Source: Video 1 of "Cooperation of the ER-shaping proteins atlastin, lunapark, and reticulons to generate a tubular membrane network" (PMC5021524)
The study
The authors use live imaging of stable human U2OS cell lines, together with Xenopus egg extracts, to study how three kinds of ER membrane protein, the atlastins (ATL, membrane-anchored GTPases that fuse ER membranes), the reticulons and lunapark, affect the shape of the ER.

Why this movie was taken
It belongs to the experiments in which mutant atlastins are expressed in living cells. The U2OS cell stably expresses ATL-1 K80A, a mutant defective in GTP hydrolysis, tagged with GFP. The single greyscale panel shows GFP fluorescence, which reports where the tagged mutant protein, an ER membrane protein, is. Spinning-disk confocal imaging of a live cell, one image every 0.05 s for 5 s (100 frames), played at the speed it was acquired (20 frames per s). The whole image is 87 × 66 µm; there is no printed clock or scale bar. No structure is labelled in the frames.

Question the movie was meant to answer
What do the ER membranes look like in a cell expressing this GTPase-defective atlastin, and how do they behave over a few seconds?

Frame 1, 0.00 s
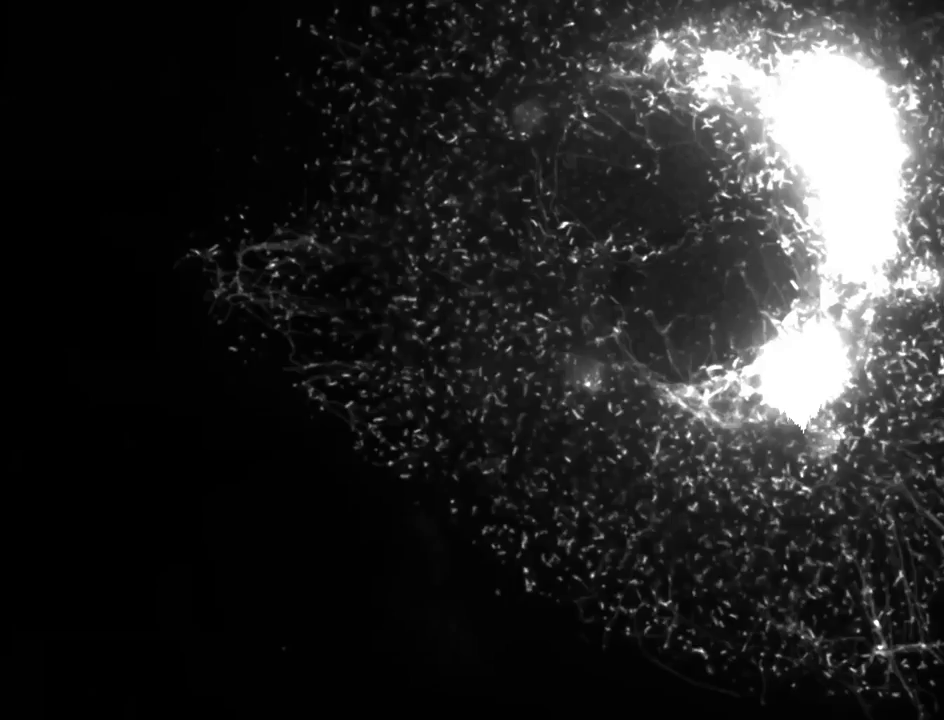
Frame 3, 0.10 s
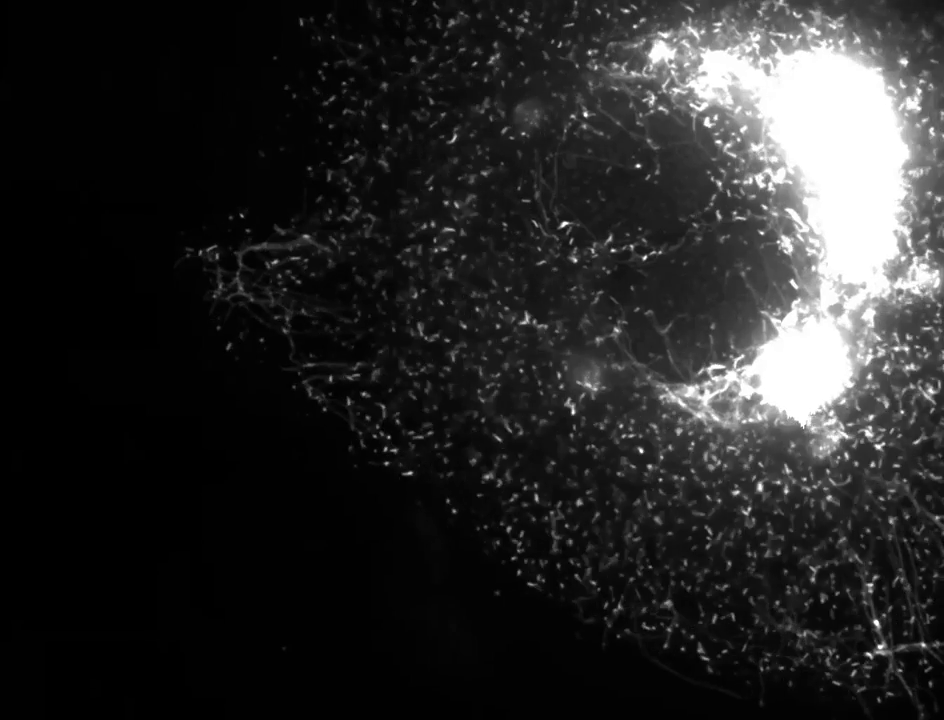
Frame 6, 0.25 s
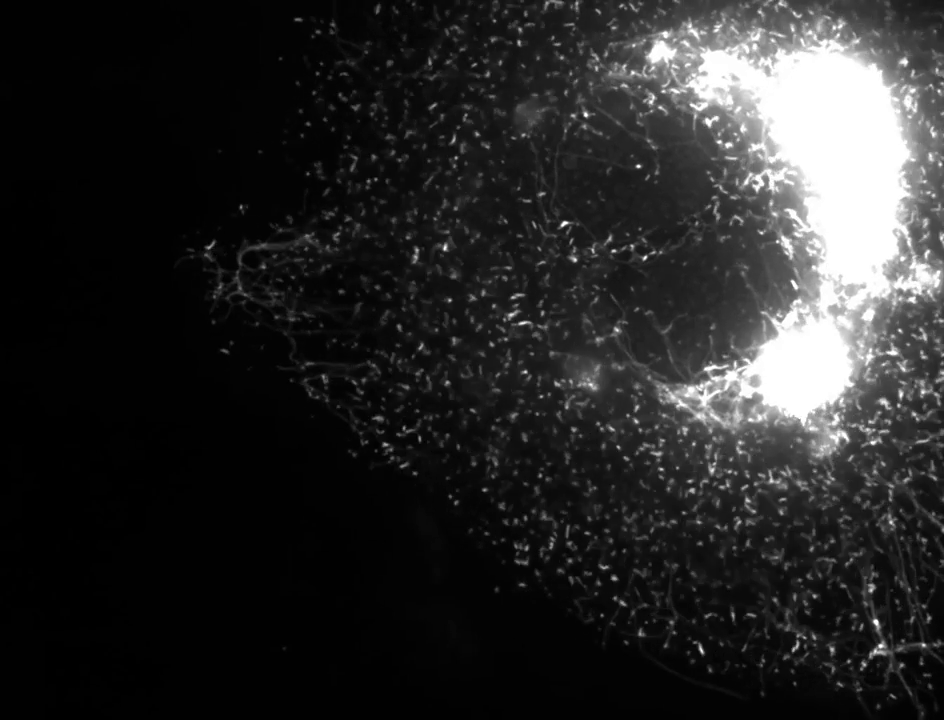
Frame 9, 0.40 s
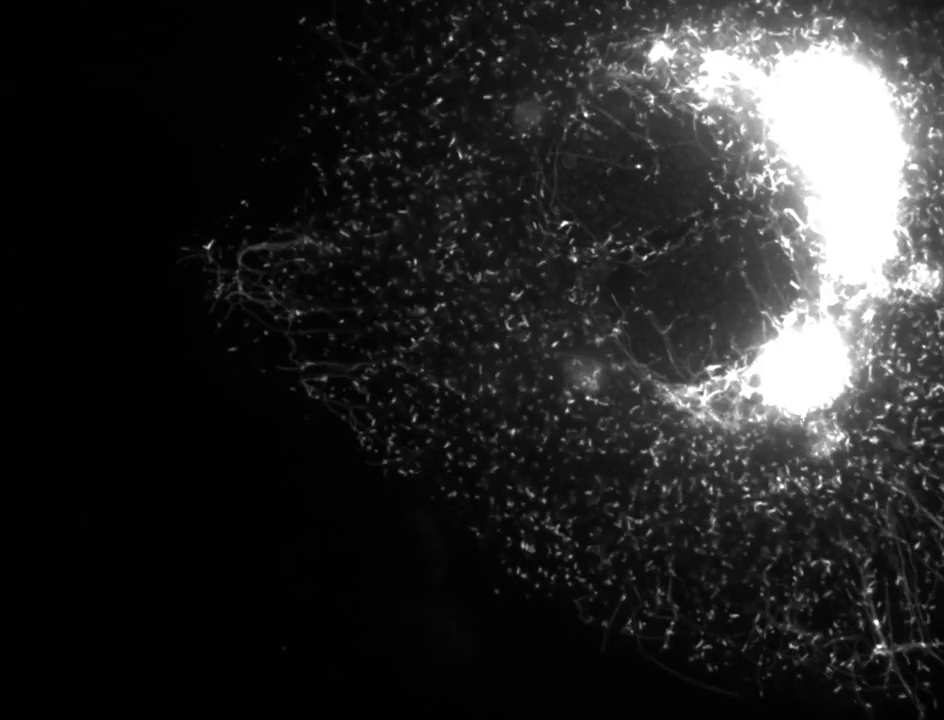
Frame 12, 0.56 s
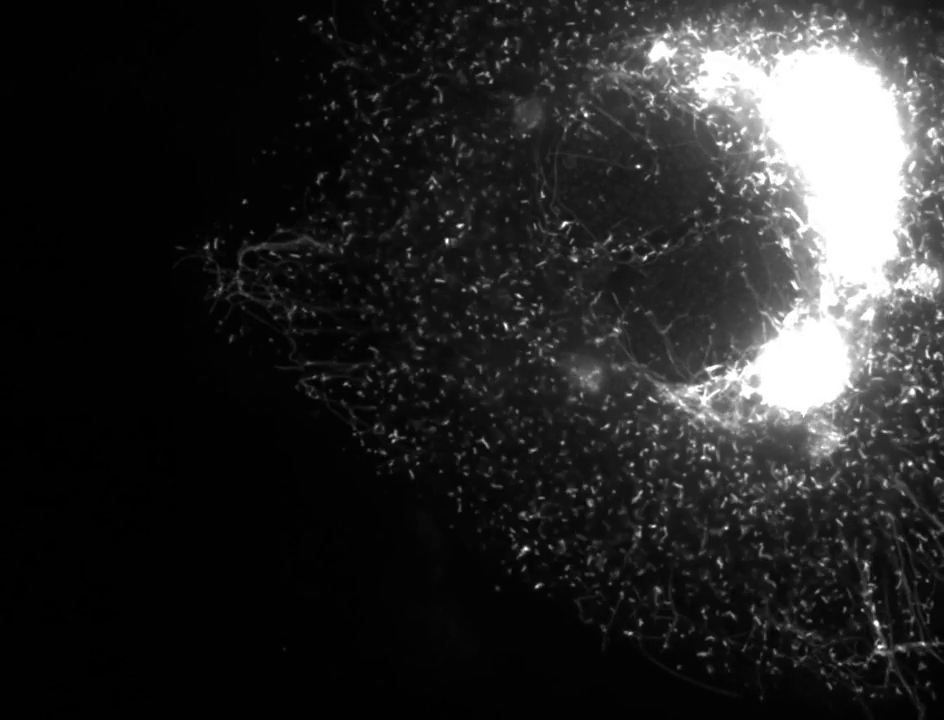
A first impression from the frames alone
Short chains and arcs of free rods recur in one belt of cytoplasm. The notes dismissed each alignment separately (chain at 0.71 s, zigzag at 1.01 s, row at 2.17 s, arc at 3.69 s), and the sheets suggest others at about 1.41-1.52 s and 3.13 s. Most lie in the same belt below the smaller mass, where rods also look brighter and more crowded. Repetition at one place could mean weak, reversible docking, a hidden scaffold such as a microtubule bundle, or tubules that keep entering focus. The simple alternative is that higher local density gives more chance alignments, and that attention was drawn to this area by the close-up. This could reveal tethering without fusion that lasts less than about 0.1 s.

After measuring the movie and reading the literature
Brief chains of ER fragments look like chance
In a cell whose endoplasmic reticulum has broken into fast-moving rod-like pieces, the short rows of pieces seen in one area are about as common as random placement at the same crowding gives, and they do not last or return to a fixed track.

In this one U2OS cell, GTPase-defective atlastin has broken most of the peripheral ER into rods about 0.7 um long that move so fast that a frame 0.05 s later looks largely new. The first reader saw rows, a zigzag and an arc in one belt and asked whether they show brief docking, a hidden scaffold, or tubules entering focus. The shapes are there, and the belt's rods are brighter and somewhat more crowded. The question is whether they exceed coincidence.

The tests needed were a density-matched comparison, other regions, and recurrence. A microtubule marker, a dimerisation mutant movie and faster imaging would be needed to exclude tethering; none exists here.

I compared all 100 frames with surrogates made from real rods of other moments. Chains of three or more number 2.44 per frame in the belt; surrogates give 3.1, 2.44 and 2.2-2.6, depending on whether rods may overlap, may not, or must keep a one-pixel gap. The measurement does see chains: adding three per frame raised them from 3.2 to 5.2, and in Video 2 tubule-rich cytoplasm shows 2.52 against 0.95. For such chains, 8 of 8 cited frames are ordinary. Per 100 rods, the belt has 4.1 end-to-end pairs against 3.0-3.8 in five other regions, and pairs follow density squared.

Not everything is null. End-to-end pairs exceed the forced-gap surrogates by 0.64-0.79 per frame (2.3-2.6 standard errors), although they do not exceed the other two. The closest pairs lean end-on in 4 of 4 regions, most weakly in the belt, and there are fewer of them than in surrogates. Detector merging of side-by-side rods, or one rod split in two, could do this; real tip contact is untested. Recurrence at the same place and axis is 3.6% one frame later and about 2% thereafter, which persistence of the rods themselves may explain. None of this singles out the belt.

An early detector and a miscoded surrogate both gave excesses and are rejected for stated faults.

The source paper reports fragmentation and rapid movement; Figures 1, 7, 10 and their supplements show it, and no alignments are described where I looked. Yeast atlastin tethering needs GTP hydrolysis and is then long-lived, so abundant momentary tethers are not expected. I conclude, for this belt in this cell, that the recurring chains are chance alignments (about 0.85).

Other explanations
1. Weak reversible docking or tethering without fusion: needs excess end-to-end or side-by-side pairs, and loss with a dimerisation mutant. For: forced-gap result and end-on lean above. Against: no pair excess under two other nulls, no excess of chains, side-by-side pairs below the null (2.05 vs 3.4-4.4; may be detector merging). The mutant, a second marker and faster imaging are not available here. About 0.08, and then for the whole cytoplasm rather than the belt.
2. Hidden scaffold such as a microtubule bundle: needs recurring place and axis. Slight one-frame recurrence and weak pair-axis order 0.11 are for it; the fall to background by 2 frames is against. No microtubule marker. About 0.03.
3. Tubules entering focus, or single long bent fragments: for, long objects exceed the two exclusion nulls (8.65 vs 7.1-8.1) though not the overlap null (11.0); long tubules give chain excess in Video 2. Likely explains single cases, not recurrence. About 0.04.
4. Motion streaks within an exposure: against, rods that match in place over three frames are no rounder (aspect 1.53 vs 1.42) and longer objects are brighter (rho 0.47). Exposure time is unpublished. Not the main cause of rod shape; contribution to faint arcs untested.

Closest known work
Nearest: PMC5021524 (opened) - same movie; fragmentation and rapid movement reported, alignments not. Left as new: only the negative measurement.
PMC5562884 (opened, passages): yeast atlastin Sey1p in a single-vesicle assay; tethering needs GTP hydrolysis, non-hydrolysable analogues do not support it, and tethers then last 2 h. Same question, purified proteoliposomes.
PMC6628656 (opened, passages): calls ATL1 K80A GTP-binding defective; it does not rescue ER shape in atlastin-null cells; R77A tethers without fusing. Fixed-cell and cargo work, no fragment contacts in the passages read.
PMC6876568 (opened, passages): reticulon-driven ER fragmentation; no fragment pair statistics in the passages read.
PMC10954664, PMC8688574: abstracts only.

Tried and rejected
1. A first detector that split rods at every local maximum gave a belt excess of pairs (6.86 vs 4.61) and chains (3.75 vs 2.86). Rod counts were unmatched (125 vs 111), and its control was nearly blind (one injected chain left chains at 3.12 vs 3.12). Rejected.
2. A null meant to forbid overlap gave large excesses in 3 of 3 regions (belt pairs 4.75 vs 2.76, chains 2.44 vs 1.06; a check, EXC 0). A coding error (zero dilation steps means fill) reserved each rod's whole box. Rerun with the error fixed: 4.57 and 2.44.
3. The forced-gap null is kept and reported as adverse. Forbidding near-contact removes chance contacts, so it is biased towards an excess.
4. The overlap null is imperfect the other way: too many long merged objects (11.0 vs 8.65).
5. A check gave no output. Belt contrast falls over the movie (14.7 to 10.4), so thresholds follow local contrast; saturated and static areas masked (2.4% of belt). Single-chain injections on 10 frames were noisy, so sensitivity rests on the three-chain control and Video 2.

